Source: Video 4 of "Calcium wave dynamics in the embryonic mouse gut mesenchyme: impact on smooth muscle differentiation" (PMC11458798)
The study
The authors image calcium activity in the mesenchyme (the tissue that forms gut muscle) of dissected embryonic mouse guts, use drugs to test what it depends on, and ask how it relates to smooth muscle differentiation.

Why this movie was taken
It is part of the drug tests on midgut from embryonic day 12.5. Mesenchymal cells express the calcium sensor GCaMP6f (shown in grey, brighter when calcium rises). The living gut is held in agarose at about 36.5 °C and filmed by confocal microscopy, generally at 2 frames per second. (S)-(-)-Bay K8644 (BayK, 2 µM), an agonist of the L-type calcium channel CaV1.2, is added directly to the dish. The movie opens with a title card; a label in the image gives the drug condition, and one late label reads "BayK 2 uM - after 15 min". The printed clock is in min:sec and reads 19:58 in the last frame; it may jump between segments. Scale bar 50 µm.

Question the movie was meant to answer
Does the CaV1.2 agonist change calcium activity in the early midgut, and if so, how, and does any effect vary with time after addition?

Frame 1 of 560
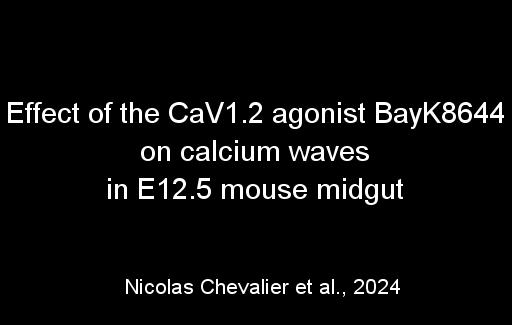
The embryonic day 12.5 midgut is a tube of epithelium wrapped in mesenchyme, part of which is just starting to become circular smooth muscle, while migrating neural crest cells build the enteric nervous system within it. GCaMP6f in the mesenchymal cells brightens when cytosolic calcium rises, so it reports calcium activity rather than voltage or contraction.

In more mature gut muscle, depolarization opens CaV1.2, calcium enters, and current passing through gap junctions brings neighbouring cells to threshold, so a wave spreads; calcium released from internal stores can add to the rise or carry waves by itself. How much this early mesenchyme relies on CaV1.2 is what the drug can probe. (S)-(-)-BayK8644 holds the channel open longer and lets it open at more negative voltages, but it needs channels that are present and at least occasionally opening. If CaV1.2 is limiting, events should become more frequent, larger, longer or more widely spread. Sustained calcium entry could later inactivate the channels or engage other brakes, so the response may change with time.

The title card names the agonist, stage and tissue but shows no cells, so the gut's resting activity is still unknown; the pre-drug recording, if shown, must supply that baseline.

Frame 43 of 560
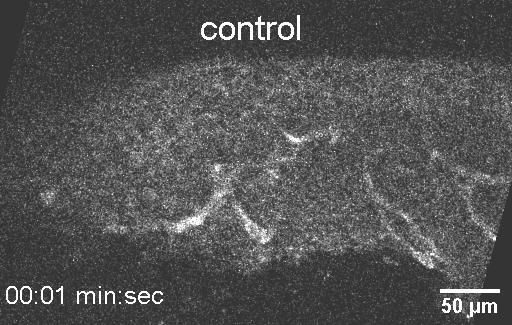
Before any drug, the midgut mesenchyme appears to be near rest. GCaMP6f signal is low and fairly even across the roughly 160 µm wide gut, with no bright front or patch of cells standing out, so no calcium wave is evident at 00:01. Low signal is expected if pumps and exchangers hold cytosolic calcium low between events, but one moment cannot show whether these cells are silent or simply between waves.

The brightest elements are slender, branching cords, several reaching one edge of the gut. Their shape suggests blood vessels, perhaps entering from the mesenteric side, with signal from vessel-wall cells or from autofluorescence of blood. Elongated mesenchymal cells or neural crest strands are less likely alternatives. If the cords stay bright at the same places, that will argue for standing signal rather than a calcium event. This control segment now provides the start of the baseline against which BayK's effect must be judged.

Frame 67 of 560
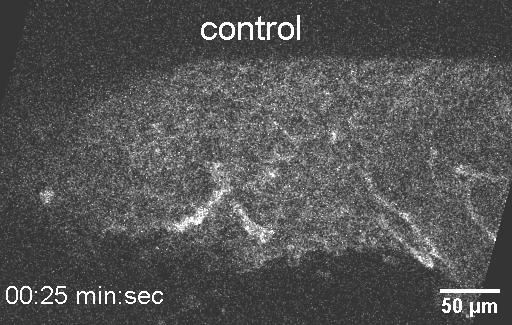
The untreated mesenchyme fires spontaneously, so the quiet moment at 00:01 was a pause between events rather than silence. A small local event comes first: between 00:07 and 00:15 a patch roughly 50-70 µm across, far from the tapered end, raises and loses calcium without recruiting the rest. Then, from 00:18, calcium rises within about 2 s across most of the gut's width and more than 200 µm of its length. It peaks at 00:20, and by 00:25 about a fifth of the rise remains. The event spends about 5 s above half its peak.

So many cells rising almost together suggests coupling, probably through gap junctions, though a shared diffusible signal could also do it; the local event shows that not every firing spreads. Channel entry or store release could supply the calcium; pumps and exchangers then clear it. The rise is too fast at one image per second to fix an origin.

Most bright cords kept their position and signal throughout, favouring standing vessel-like signal. The short mid-tissue strand faded gradually, either from falling calcium or a slight focus shift. BayK must now be judged against sparse, brief events.

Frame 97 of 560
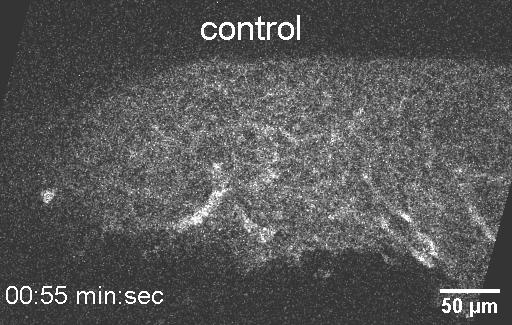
The untreated mesenchyme rests for about 25 s, then calcium begins to rise again. GCaMP6f signal falls through the tail of the first event until about 00:30, as pumps and exchangers finish clearing it. The cells then stay low through 00:54, and by 00:55 a modest, diffuse rise spans the middle of the gut, reducing the contrast between the mesenchyme and the cords.

The onset therefore takes about a second, roughly 37 s after the onset of the first regional event. That fits cells that share activity and must clear calcium, and perhaps recover their channels or refill their stores, before firing again. Two events do not establish a rhythm, and the source and direction of this one are unresolved.

The cords keep their places through the quiet period, including a branched mid-tissue strand, which again favours standing vessel-like signal over mesenchymal firing.

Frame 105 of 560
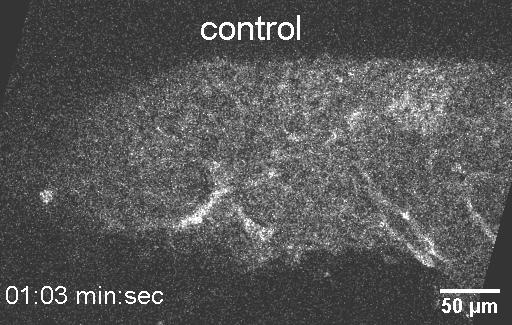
The untreated mesenchyme completes its second spontaneous transient, which grows well beyond the modest rise at 00:55. GCaMP6f signal jumps within about a second, peaks near 00:58 across much of the gut's width, then fades over roughly 5 s. The tapered end responds weakly. The middle brightens slightly before the region farther from that end, hinting at spread in that direction, but the rise is too fast to fix an origin.

The fast rise and slower fall fit near-synchronous recruitment of coupled cells, probably electrically through gap junctions, followed by calcium clearance. Recovery is uneven: a patch roughly 50 µm across near the gut edge opposite the cords fills in by 00:58 and is still raised at 01:03. Its cells may clear calcium more slowly, or have taken up more.

One strand beside the paired cords brightens and fades with the event, so not every cord-like signal is standing; some elongated cells there probably participate. The two control peaks lie roughly 37 s apart.

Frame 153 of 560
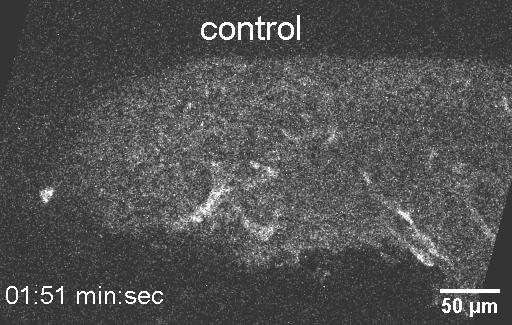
The untreated mesenchyme clears the last of its calcium and then goes back to rest. The slow patch opposite the cords, still raised at 01:03, has fallen to the level of its neighbours by about 01:08, so its cells merely recovered later. Pumps and exchangers probably did this, returning calcium to stores or out of the cell.

GCaMP6f signal then stays low and even through 01:51, with no regional rise at any point. That is about 53 s after the 00:58 peak, already longer than the earlier 37 s gap. Firing is therefore irregular, probably because cells reach threshold by chance rather than only waiting out a fixed recovery time.

The main cords persist throughout, but fainter strands come and go while the mesenchyme is quiet. This weakens my earlier inference that a strand took part in the second event; slight focus shifts could explain such changes. Any BayK effect on frequency must exceed this variability.

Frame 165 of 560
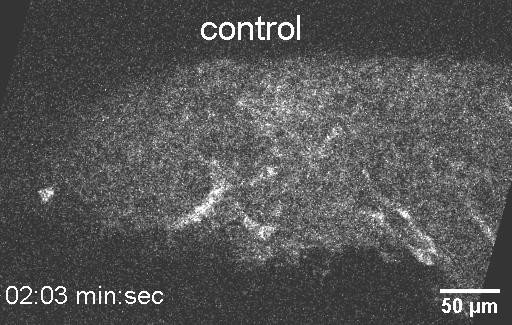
The untreated mesenchyme fires a third spontaneous event, about 58 s after the second peak, again after a longer pause than the first. GCaMP6f signal starts to rise at 01:52, peaks around 01:55-01:57 and has about a third of its rise left in mid-gut at 02:03. It spends about 8 s above half its peak, against 5-6 s for the first two, so untreated events already vary in length. The fast rise suits regenerative recruitment of coupled cells; the slower fall suits calcium clearance.

This event seems to travel: cells far from the tapered end are raised first, cells near mid-gut peak 1-2 s later, and recovery follows the same order. That is opposite to the direction hinted at in the second event, so the initiation site probably varies. The event stops near mid-gut and the tapered end barely responds, perhaps because its cells are weakly coupled, less excitable or partly out of focus.

The last cells to recover again lie opposite the cords, but about 100 µm nearer the tapered end than in the second event. That side tends to stay raised longer, while the exact patch changes, so arrival time probably matters as well as local clearance. The strand beside the paired cords rises and falls with the event, restoring my earlier inference that it participates.

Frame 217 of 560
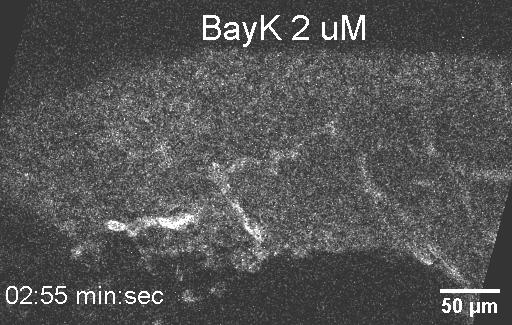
The mesenchyme clears the third event by about 02:08 and then rests through the first 35 s labelled BayK, with no calcium wave and no sustained rise in baseline. GCaMP6f signal remains low and even to 02:55. Silence now runs to nearly 50 s after that recovery, which is within the range of the 37-58 s control spacing or just beyond it.

This lag does not argue against CaV1.2. BayK must diffuse through agarose and tissue, and it prolongs openings rather than forcing closed channels open, so polarized resting cells may show little until they next fire.

The gut slides into a different optical section over about 4 s, from 02:05 to 02:09, while still labelled control; the new label appears about 10 s later. The change outlasts the calcium event, so it probably reflects handling around drug addition rather than contraction. The tapered end now looks fuller, supporting focus as one reason it seemed weakly responsive. Local comparisons with control need caution.

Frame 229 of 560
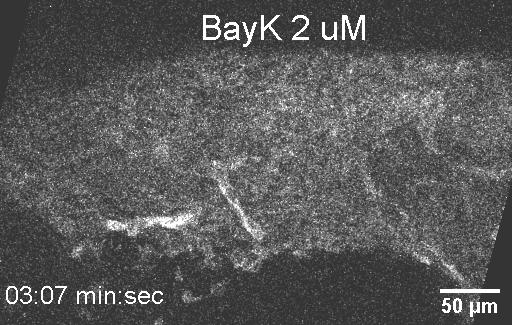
The mesenchyme fires its first clear event under BayK, a strong regional calcium transient that is still spontaneous in form. GCaMP6f signal begins to rise at 02:56, peaks around 02:59-03:00 and is down to roughly a fifth of its rise by 03:07. Cells farthest from the tapered end lead by about half a second, and the active region then extends toward that end before stopping near the slanting cord.

Recovery is uneven: cells near the mesenteric side, farthest from the tapered end, dim first, while a band nearer the opposite edge stays raised through 03:05. That band may take up more calcium or clear it more slowly.

The tapered end, although now fuller in the section, still barely responds, so weak coupling or excitability becomes likelier than focus alone. The rise is about 20-50% larger than in control, which would fit longer CaV1.2 openings, but the changed section could contribute. It spends about 8.5 s above half its peak, like the third control event, so one transient cannot establish a drug effect.

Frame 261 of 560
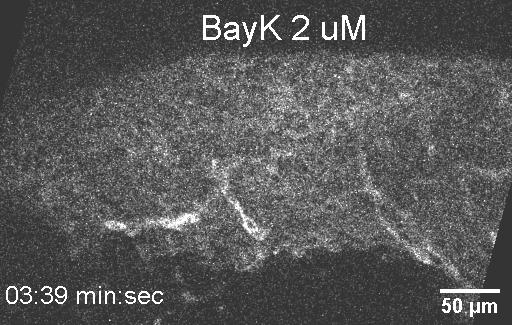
The mesenchyme recovers fully and then fires a second event under BayK, about 36 s after the first began. GCaMP6f signal is low by about 03:13 and stays there to 03:31, so the drug has not produced a sustained calcium rise. A transient then rises from 03:32 and fills mid-gut by 03:34; about a third of it remains in mid-gut at 03:39. It spends about 5.5 s above half its peak, so neither its length nor its recovery departs from control.

Calcium again rises strongly up to the slanting cord and much less in the tapered end. This repeat suggests a real regional difference in coupling or excitability, though focus may contribute. The cells farthest from the tapered end rise slightly first and are already dimmer than mid-gut at 03:34, so they are recruited and recover earlier.

The gap is near the shortest control gap, so faster firing is possible but unproven. Between 03:08 and 03:14 the cords change course and then return, including those by the tapered end, whose cells barely fired. The tissue therefore slipped briefly through the optical section some 10 s after the calcium peak; a delayed contraction elsewhere along the gut or slight drift could do this.

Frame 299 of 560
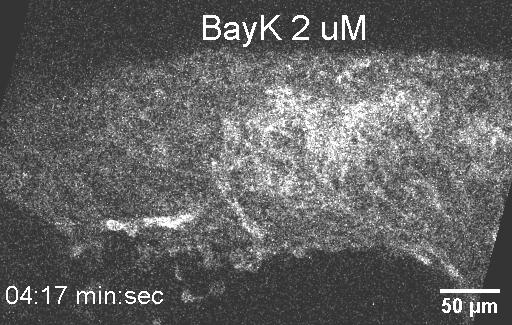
The mesenchyme rests for about half a minute and then fires a third strong calcium event under BayK. GCaMP6f signal is low from about 03:46 to 04:14, so the cells still restore calcium fully; a regional transient then rises within 2 s. The gap since the second BayK event is roughly 43 s, after one of about 36 s, against 37 and 57 s in control. Firing may be slightly faster, but not convincingly. The consistently strong events would fit more calcium entering per firing, with BayK acting on cells that still start events spontaneously.

Mid-gut cells beyond the slanting cord respond most and the tapered end weakly, repeating the earlier regional pattern. The mesenteric side far from the tapered end rises about half a second before the mid-gut core, yet is dimmer by 04:17, so those cells are recruited early but carry a smaller or shorter rise.

From 03:40 the cords, including those beside the nearly silent tapered end, shift toward their pre-drug pattern, then drift back unevenly over about 25 s while calcium is low. This is whole-tissue movement through the optical section, not a response of the firing cells alone. As calcium rises at 04:15-04:17 the far cord and mid-tissue strand are lost, but the resolvable cord segments near the edge do not move measurably, so masking by bright neighbours explains this best.

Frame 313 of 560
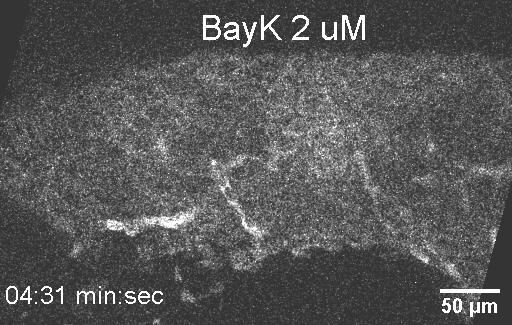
The third event under BayK outlasts all earlier ones, the first sign here that the agonist may prolong the calcium transient. Mid-gut GCaMP6f signal is already high at 04:17, strongest around 04:21, stays high at 04:26 and has about a quarter of its rise left at 04:31. It spends about 13 s above half its peak, against 5-8 s in control.

The final fall still takes only several seconds, as in control, so the cells seem to hold calcium high longer rather than clear it more slowly. Longer CaV1.2 openings would do this, though one long event could be chance variation.

Recovery moves inward: cells beside the slanting cord and those farthest from the tapered end dim by 04:22-04:24, leaving a core about 150 µm wide. Core cells probably carry more calcium current or were recruited later.

The far cord and the mid-tissue strand become visible again as calcium falls. The cord lies within about a micrometre of its earlier place before, during and after the event, so it was mostly masked by bright neighbours, and no clear contraction accompanies this long event.

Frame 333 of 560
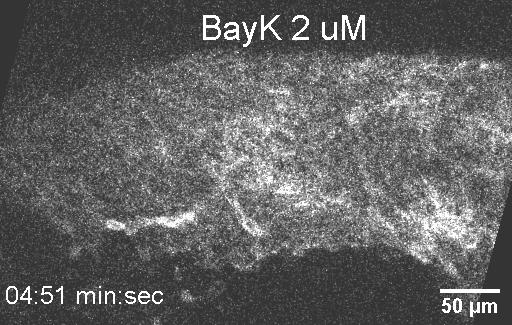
The mesenchyme shows a confined, very bright burst, followed by a separate regional transient. The third event clears fully by 04:34-04:38. At 04:41 a cluster about 25 µm across, near the mesenteric side and far from the tapered end, raises its calcium; within 3 s it is about 60 µm wide and locally brighter than any earlier event. It then stalls, while neighbouring cells stay near rest through 04:48.

Its edge advanced at only about 10 µm/s, against hundreds of µm/s for the regional events. Such slow, confined growth suggests store release and a diffusing messenger more than electrical spread; BayK-enhanced entry in a poorly coupled cluster is also possible. Similar bright, confined bursts occur in another untreated gut of this stage, so neither BayK nor injury is needed to explain it.

From 04:49 a regional transient rises within about 2 s up to the slanting cord, strongest in mid-gut and patchy beyond it. It appears first in mid-gut and toward the tapered end and last in the far cells opposite the mesentery, so it did not spread out of the burst. Its roughly 34 s interval since the previous event fits spontaneous firing. The burst is only starting to fade at 04:51.

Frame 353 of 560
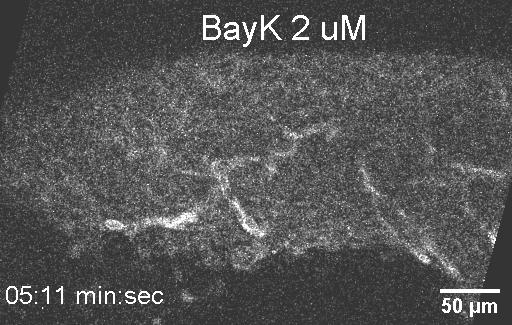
The mesenchyme ends its fourth BayK event quickly and returns to rest, so the longer transient seen in the third event was not sustained. By 04:58 only cells at the far edge of view remain raised; all are near rest by 05:01. Mid-gut spends only about 5 s above half its peak, within the control range, so the prolongation may have been chance.

Mid-gut cells dim first, by 04:54, while activity lingers toward the side opposite the mesentery and then in the cells farthest from the tapered end. This matches the order in which they rose, as expected for a wave spreading away from mid-gut and not out of the burst.

The burst cluster also clears by about 04:58, so its cells still extrude or store calcium well, arguing against lasting injury. A small bright spot at the nearby edge persists, perhaps a single cell or vessel. The cords reappear in their earlier places, and quiet through 05:11 is normal spacing.

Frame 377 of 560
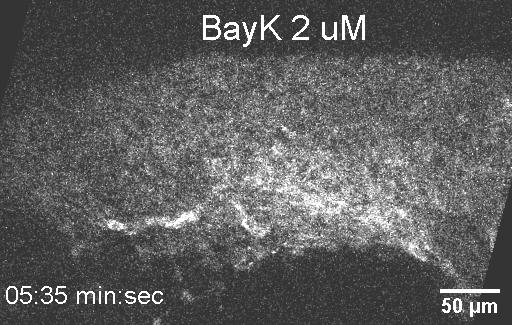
The mesenchyme now holds calcium high far longer than in any earlier event, and raises it about twice as far as in control, which strengthens the case that BayK prolongs and enlarges each firing. GCaMP6f signal is at rest at 05:11, rises from 05:12 and is strong across mid-gut by 05:15. It stays near its peak through 05:27, eases by 05:31 and is still raised near the mesenteric side at 05:35. It spends about 21 s above half its peak. My suggestion that the third event's length was chance now looks less likely. The rise is fast and followed by a plateau, as expected if CaV1.2 openings lengthen and entry keeps pace with clearance; store release could contribute.

This event began only about 24 s after the fourth, the shortest gap so far, so firing may also be easier to trigger.

The side opposite the mesentery recovers first, reversing the fourth event's order, so neither side is always slower to clear calcium. Beyond the slanting cord the rise is still only about a quarter to a half of that in mid-gut, but roughly three times its control size, so BayK eases that limit without removing it. The mesenteric edge moves inward by under a micrometre and returns as calcium falls, consistent with at most a very small contraction.

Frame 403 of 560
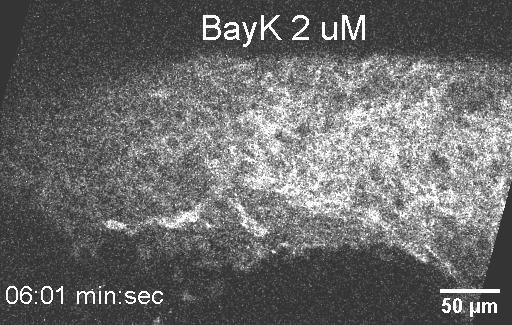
The mesenchyme clears its longest event, rests for at least 13 s, then fires a sixth strong event under BayK. GCaMP6f signal is nearly at rest by 05:40, after roughly 28 s. It stays low through 05:55, so even prolonged entry leaves pumps and stores able to restore baseline.

Calcium is rising by 05:57, most clearly in cells far from the tapered end, and by 06:01 is strong through mid-gut to the slanting cord, suggesting spread toward that cord. The tapered end rises only modestly. Onset comes about 45 s after the fifth, so firing is not steadily faster; longer events are the better-supported BayK effect, through longer CaV1.2 openings.

The far cord is visible on its steep course at rest and looks flatter at 05:57. Its resolvable part near the edge, the slanting cord and the mesenteric edge have not moved measurably at that moment, so this is not contraction: elongated firing cells running along the mesenteric side light up beside the cord and hide its upper part.

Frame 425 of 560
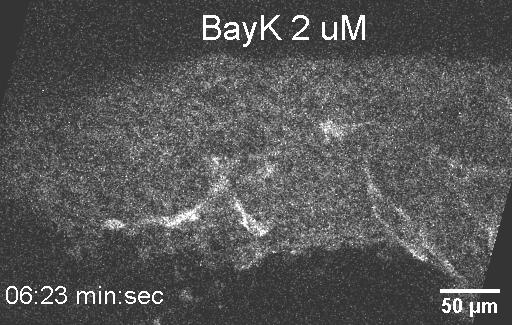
The mesenchyme again holds calcium high through a long plateau and then releases it abruptly. GCaMP6f signal in the sixth event stays strong in mid-gut from 06:01 through 06:16, drops by 06:19 and is near rest at 06:23. It spends about 22 s above half its peak, roughly three to four times the control value, so two successive long events now make prolongation convincing for this gut after BayK. The final fall still takes only about 5-7 s, pointing to sustained entry through CaV1.2 rather than slowed clearance; channel inactivation or repolarization probably ends the plateau.

Recovery again moves inward, with cells farthest from the tapered end and near the edge opposite the mesentery dimming before the mid-gut core. A cluster about 20 µm across in mid-gut remains bright at 06:23, either late-recovering cells or standing signal unmasked.

The far cord becomes visible again as calcium falls, close to where it was before the event, so it was mainly masked. The slanting cord and mesenteric edge move inward by up to about a micrometre during the plateau and only partly return, so a very small contraction cannot be told from slow drift.

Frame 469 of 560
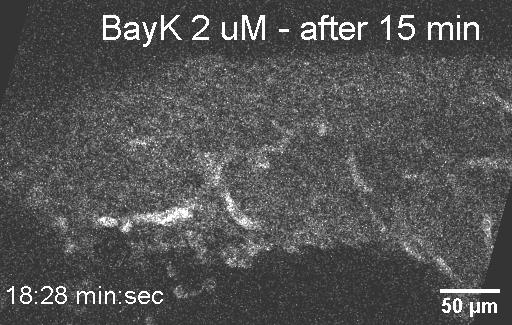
After about 15 min in BayK, the mesenchyme still rests between spontaneous events, so prolonged exposure has neither silenced it nor locked its calcium high. The sixth event had cleared by 06:30. The mid-gut cluster faded with it to a thin strand, so it was mainly late-recovering cells rather than standing signal. About 11 min are then skipped.

GCaMP6f signal is low at 18:06, rises from 18:09 in the cells farthest from the tapered end, peaks at 18:11 through mid-gut to the slanting cord, and is low again by 18:18. It spends only about 4 s above half its peak, shorter than the 5-8 s of control and far shorter than the 21-22 s plateaus soon after addition. The rise is also about a third of those plateaus and somewhat below control. The prolongation seems to have waned, perhaps through CaV1.2 inactivation, stronger potassium currents or drug loss, but one event cannot show this. The gut has also moved by several micrometres since 06:38 and the section differs from control, which limits the brightness comparison more than the timing. A small cluster near mid-gut stays bright after its neighbours, as it did when the sixth event recovered.

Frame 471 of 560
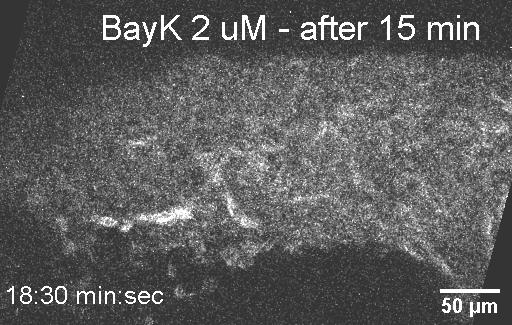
The mesenchyme fires again only about 20 s after the previous event began, a shorter gap than the 37-57 s seen in control. GCaMP6f signal is low at 18:28, slightly raised far from the tapered end at 18:29, and clearly higher by 18:30 from mid-gut to the far edge of view. The wave thus spreads toward the tapered end, crossing more than 200 µm within about a second, which suits electrical spread between coupled cells better than a slowly diffusing messenger. BayK, by letting CaV1.2 open at more negative voltages, may now bring cells to threshold sooner, but one short gap cannot establish this. The rise is still modest and may not have peaked, while the tapered end changes little.

As calcium rises, the far cord fades, the mid-gut strand looks different and a new strand appears, while the brightest cord toward the tapered end, the slanting cord and the mesenteric edge stay put. The changes are confined to the firing region, so masking by bright neighbours and elongated firing cells explain them better than contraction.

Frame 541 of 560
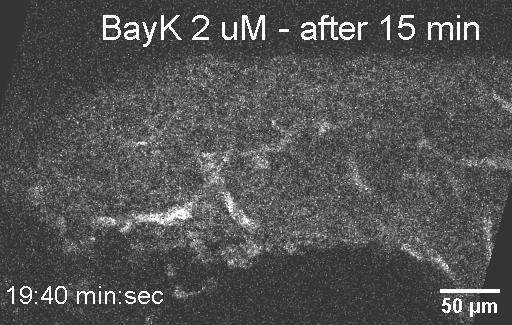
After about 15 min in BayK, the mesenchyme fires brief events in quick succession. The transient rising at 18:30 peaks at 18:31 and is nearly gone by 18:37. Further events peak at 18:45, 19:02 and 19:14, with successive onsets only about 14, 18 and 11 s apart, against 37 and 57 s in control. The first two spend about 3 s above half their peak. Firing is therefore clearly faster than before the drug, while the prolongation has waned. BayK's shift of CaV1.2 opening toward negative voltages could bring cells to threshold sooner, and shorter recovery could leave fewer channels or less stored calcium for each event, making them brief and small. Other untreated guts of this stage fire every 15-22 s, however, so a spontaneous change in rate is also possible.

The initiation site varies: the 18:45 wave runs away from the tapered end, the 19:02 wave toward it. Before the 19:14 event, calcium climbs locally from 19:06 to 19:11 near the mesenteric side, at the place of the 04:41 burst but far more weakly, while mid-gut returns to rest; a regional wave then follows within 2 s. That cluster may act as an occasional trigger.

The 19:14 event lasts longest in a patch about 80 µm wide opposite the mesentery, still raised at 19:22. All cells are at rest by 19:28 and stay there to 19:40. The cords show no measurable shift with these events.

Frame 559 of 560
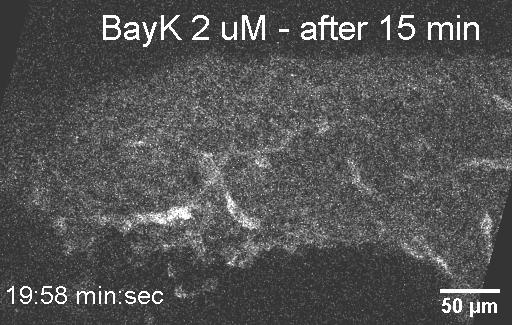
The mesenchyme fires one more short event and returns to rest, strengthening the evidence that BayK's prolongation has waned by 15 min. GCaMP6f signal is low at 19:44, rises from 19:46 in the cells farthest from the tapered end, peaks at 19:48 across mid-gut, and is back near rest by 19:54. It spends about 4 s above half its peak, a little less than control and unlike the earlier plateaus of about 21 s. It began about 34 s after the previous event, a longer rest than the 11-20 s gaps before it, so the rapid run has eased. Six events in 2 min still exceed the three in a similar time before the drug.

As calcium peaks, the mid-gut strand blurs and the far cord fades, while a round spot and an elongated element appear and then vanish. The cords and edge do not shift measurably, so these are probably firing cells that briefly mask the cords.

Overall, BayK first lengthened and enlarged events without abolishing rest, and later events were brief but frequent, so CaV1.2 probably contributes to calcium entry and excitability here. Channel inactivation or stronger repolarizing currents may later limit that entry, although this single gut cannot separate them from drug loss, changed focus or a spontaneous change in rate.

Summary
The embryonic mesenchyme behaves as a coupled, excitable tissue: calcium rises together across many cells within seconds, probably through gap junctions, then is cleared back to rest. In control it fired three regional events, peaking at about 00:20, 00:58 and 01:56, each with calcium above half its peak for 5-8 s, and one small local event at 00:08. Regional onsets were 37 and 57 s apart.

After the BayK label (about 02:19), resting calcium stayed low and the first event began at 02:56. Early BayK events came 24-45 s apart. The first, second and fourth were of control length; the third stayed above half its peak for about 13 s, and the fifth (from 05:12) and sixth (from 05:57) for about 21-22 s, with nearly twice the control rise, before falling quickly. That fits prolonged entry through CaV1.2 better than slowed clearance.

After about 15 min, six events peaked at 18:11, 18:31, 18:45, 19:02, 19:14 and 19:48. They were small and mostly 3-4 s long, with onsets 20, 14, 18, 11 and 34 s apart. The tissue was at rest at 19:58.

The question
Yes for this gut, with limits. Calcium activity changed after BayK, in two phases. In the first minutes events became longer and larger (frames 299-425), reaching about 21 s roughly three minutes after the label, with little change in frequency. By 15 min events were shorter and smaller than control but two to three times as frequent (frames 447-559). Waves were never abolished and calcium never stayed high between them. CaV1.2 therefore probably contributes to both calcium entry and excitability; in a companion movie of another gut, the CaV1.2 blocker nifedipine cut the events to about a fifth of their size. Later inactivation, stronger repolarizing currents or incomplete recovery between frequent events could explain the second phase. Brightness comparisons are weakened by a change of optical section at 02:05-02:09 and another displacement before 18:00. One gut, only two control gaps, no vehicle control and about 11 skipped minutes prevent a firmer answer, and another untreated gut of this stage fires every 15-22 s, so the late rate could have changed without the drug.

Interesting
1. Events repeatedly weakened at the slanting cord, and the tapered end rose little (frames 299, 403). The long BayK events raised calcium there about three times more than control ones, yet still far less than in mid-gut. This could mark a boundary in coupling, excitability or differentiation. The pattern is fairly certain, its cause is not, and depth may contribute. Volumetric imaging, dye-coupling tests and staining for connexin 43, CaV1.2 and smooth muscle actin would help.

2. A cluster near the mesenteric side fired a very bright burst at 04:41 that grew from about 25 to 60 µm in 3 s and then stalled; the next regional wave started elsewhere. The same place brightened weakly at 19:06-19:11, just before a regional wave. It could be store release or a poorly coupled, excitable cluster. Similar bursts occur in another untreated gut, so the drug is not required. Whether it can trigger waves is uncertain. Repeats with store-release and CaV1.2 blockers would test this.

3. Contraction was barely detectable. Cords seemed to vanish during events mainly because firing neighbours masked them; resolvable cords and the mesenteric edge moved by about a micrometre or less, even in the longest events. The tissue did slip through the focal plane at 03:08-03:14 and from 03:40, some seconds after calcium peaks and also beside the nearly silent tapered end. That could be contraction elsewhere along the gut or drift. A calcium-independent membrane label, tracked in three dimensions with and without a myosin inhibitor, would test it.

